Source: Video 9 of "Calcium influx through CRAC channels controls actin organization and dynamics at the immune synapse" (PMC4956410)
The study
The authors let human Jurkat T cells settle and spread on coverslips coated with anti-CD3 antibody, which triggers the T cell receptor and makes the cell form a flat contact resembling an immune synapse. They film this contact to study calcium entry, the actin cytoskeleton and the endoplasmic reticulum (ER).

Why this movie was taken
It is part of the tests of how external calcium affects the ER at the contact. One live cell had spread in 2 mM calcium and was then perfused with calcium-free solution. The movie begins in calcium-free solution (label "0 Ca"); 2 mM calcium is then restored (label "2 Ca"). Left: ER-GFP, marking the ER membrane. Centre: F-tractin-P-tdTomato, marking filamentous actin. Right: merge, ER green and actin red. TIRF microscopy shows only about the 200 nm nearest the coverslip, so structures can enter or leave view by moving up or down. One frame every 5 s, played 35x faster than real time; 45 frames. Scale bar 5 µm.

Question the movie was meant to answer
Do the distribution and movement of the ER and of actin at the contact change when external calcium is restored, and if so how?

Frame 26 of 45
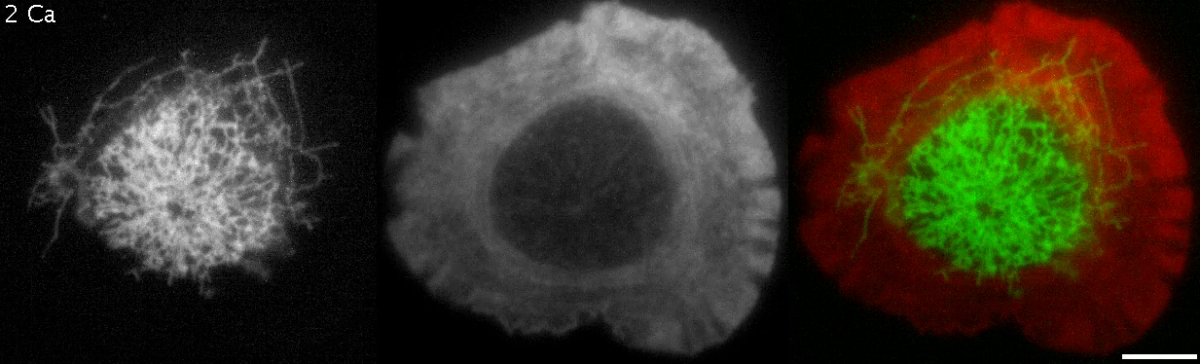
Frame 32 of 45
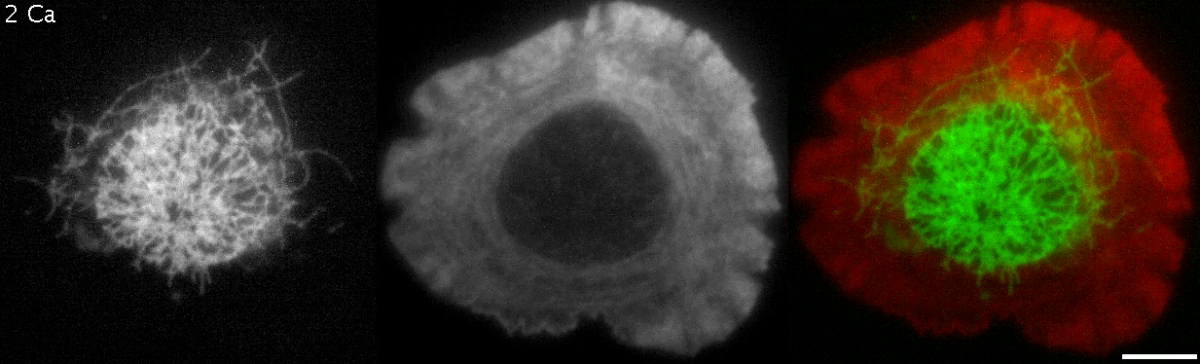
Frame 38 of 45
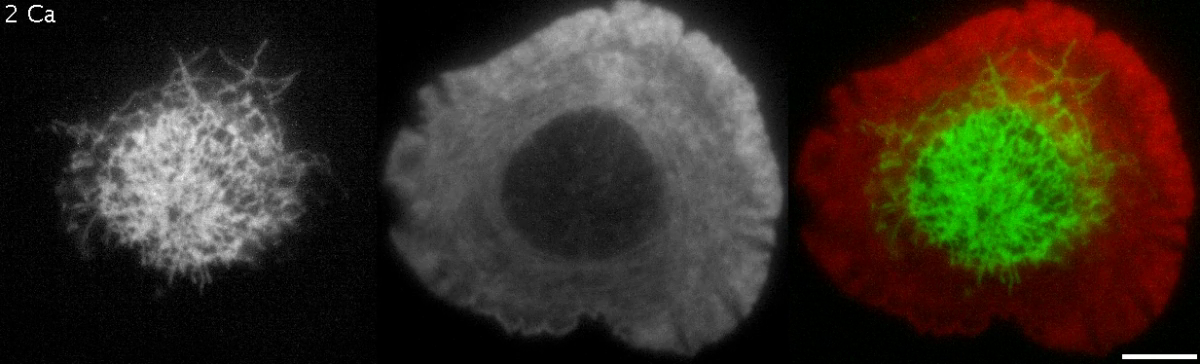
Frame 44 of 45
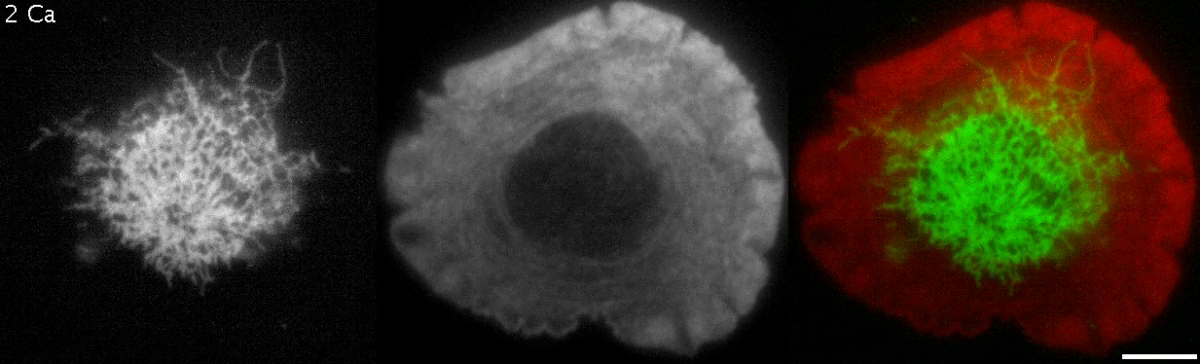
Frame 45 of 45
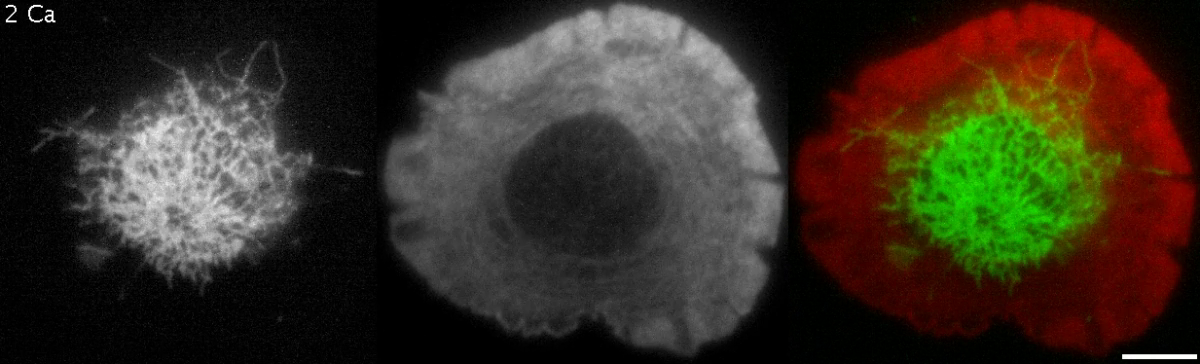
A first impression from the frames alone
The ER gains a dimmer collar lying over the actin arcs, with a sharp step to the dense ER. Seen: peripheral ER compacts into a meshwork collar around the dense ER instead of merging into it, and ER-GFP falls abruptly at the boundary. The actin-poor centre narrows while the dense ER keeps its size, so arcs come to overlap the ER edge. Inference: the actin arcs may lift the collar ER away from the plasma membrane, or the collar is simply sparser. If lifted, calcium's return would create ER that is near the contact yet unable to form ER-plasma membrane junctions, a possible feedback limit on Orai1 entry.

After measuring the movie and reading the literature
In one cell, actin overtakes central ER
In one T cell given calcium back, the inner rim of the actin ring closed in faster than the endoplasmic reticulum at its rim and over nearly still reticulum behind it, leaving a dimmer collar over the actin that is mostly explained by sparser tubules; a second cell under constant calcium did not clearly show this overtaking, and no lift off the membrane is shown.

What was not testable or went against the finding comes first. ER height and junction density cannot be read from this movie, so the proposed lift and the brake on Orai1 remain untested. The actin rim passing still ER was clear in one cell only: in Video 3, the one other movie where I measured ER flow, ER at the edge moved at 8.6 nm/s against 9.5 for the actin edge, and the dense ER shrank. Video 2, labelled for STIM1, showed no growing collar.

What this cell does. In calcium-free solution the dense ER lies about 0.6 um inside the actin's inner edge. After calcium returns the actin edge closes from 7.07 to 4.93 um radius but the dense ER keeps its area (118 to 114 um2). ER outlasts the edge in 12 of 12 sectors at the end. ER just outside the edge rises from 17% to 46% of central brightness. The first reader's observation therefore holds. The brightness step lies near the actin edge, but rotated edges do nearly as well in places and angular correlation is weak.

How the collar forms. Outer tubules move inward at up to 21 nm/s and slow to 6 nm/s at the actin edge; ER 1 um or more inside hardly moves; the edge advances at 10.8 nm/s. The edge is faster than the ER it meets in 11 of 12 sectors of this cell, though only slightly in the upper right, where fast incoming tubules supply the collar. The seen part is this mismatch. Its cause is inferred.

Is the collar lifted? Fixed pixels dim 10-17% in bright ER as actin passes, while uncrossed ER does not. But the drop is not locked to crossing and is missing in some sectors. Following the same ER, brightness is flat, 8-9% behind matched controls, whereas an imposed 15% dimming was readily seen. Isolated collar tubules match rim tubules in 0 Ca but are dimmer than rim tubules in 2 Ca (46 v 64). Sparser ER explains most of the dimness; a small lift is neither shown nor excluded.

In print. Figure 4 of the paper shows this experiment and the overlap without comment; the text covers inward transport and dimmer lamellar STIM1 tubules. Figures 1, 2, 3 and 8 were also viewed. STIM1/Orai1 puncta moving in the lamella argue against a strict bar on junctions. Neutrophil work (PMC11927589) opposes actin and contact sites; cancer-cell work (PMC3632088) finds junctions close to actin. What is left as new is a speed mismatch measured in one cell. Multi-angle TIRF with a junction marker would settle the lift.

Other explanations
A. Arcs lift the ER (about 20-25% as a contributor; needs height, not measured). For: at fixed pixels, ER in the two brightest bins changes to 0.90 and 0.83 over 40 s as the edge passes, v 1.04 and 0.99 for uncrossed inside pixels; below 1 for crossed pixels in all 6 overlapping windows. Against: dimmer crossed pixels did not fall (0.99 at 80-110, 1.06 at 40-80) though they lagged their controls (1.13, 1.24); the drop is not time-locked (0.92 at true crossing, 0.87 when shifted +3 or +6 frames) and is absent in some sectors (1.02 and 1.04 at 160-200 and 290-360 degrees). When ER is followed (353 tracked points), brightness is flat (113 to 112) while controls rise 112.5 to 122.6; an imposed 15% dimming was detected (109 to 101). Patch tracking saw no dimming (+0.6 to +2.7% per 10 s near the edge).
B. Sparser ER with no height change (about 65%): see above; cannot account for 64 v 46.
C. The ER moves with the ring and the overlap is only dense ER being compacted: fits Video 3 better than this movie; here excluded by the speeds in 11 of 12 sectors, except possibly 0-30 degrees.
D. Clipping, bleaching, bleed-through, misregistration (under 5%): checked.
E. Feedback limit on Orai1: untested. The paper's STIM1/Orai1 puncta moving through the lamella argue that ER over actin can form junctions.

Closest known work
Nearest: PMC4956410 (opened): same movie and figure; actin carries ER tubules inward, ER and STIM1 dense in the centre and dimmer in the lamella. Left as new: the measured overlap and the speed mismatch at the actin edge, in one cell.
PMC11927589 (opened, passages): in spreading neutrophils contact sites are excluded from adhesive membranes, more abundant there without Stim1/2, where actin is thinner. Same idea of actin opposing ER-membrane contact; differs in cell, electron microscopy, no moving arcs.
PMC3632088 (opened, passages): in migrating PANC-1 cells most junctions lie within 0.5 um of polymerised actin and some slide; speaks against actin simply forbidding junctions.
PMC6658532 (septins): opening of the abstract only.

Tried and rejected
Fixed-pixel dimming as proof of lift: rejected, since ER at the edge drifts inward and carries its gradient, and the drop is not time-locked (24 v 28, 34). Overtaking as a general behaviour: not supported by Video 3. Step set by the actin edge: only modest specificity against rotated edges, angular correlation 0.14. Skeleton density: detection fails in the crowded centre, not used. Not run: ER height, junction density, and calcium-free or constant-calcium cells with the same pair of labels apart from Video 3.

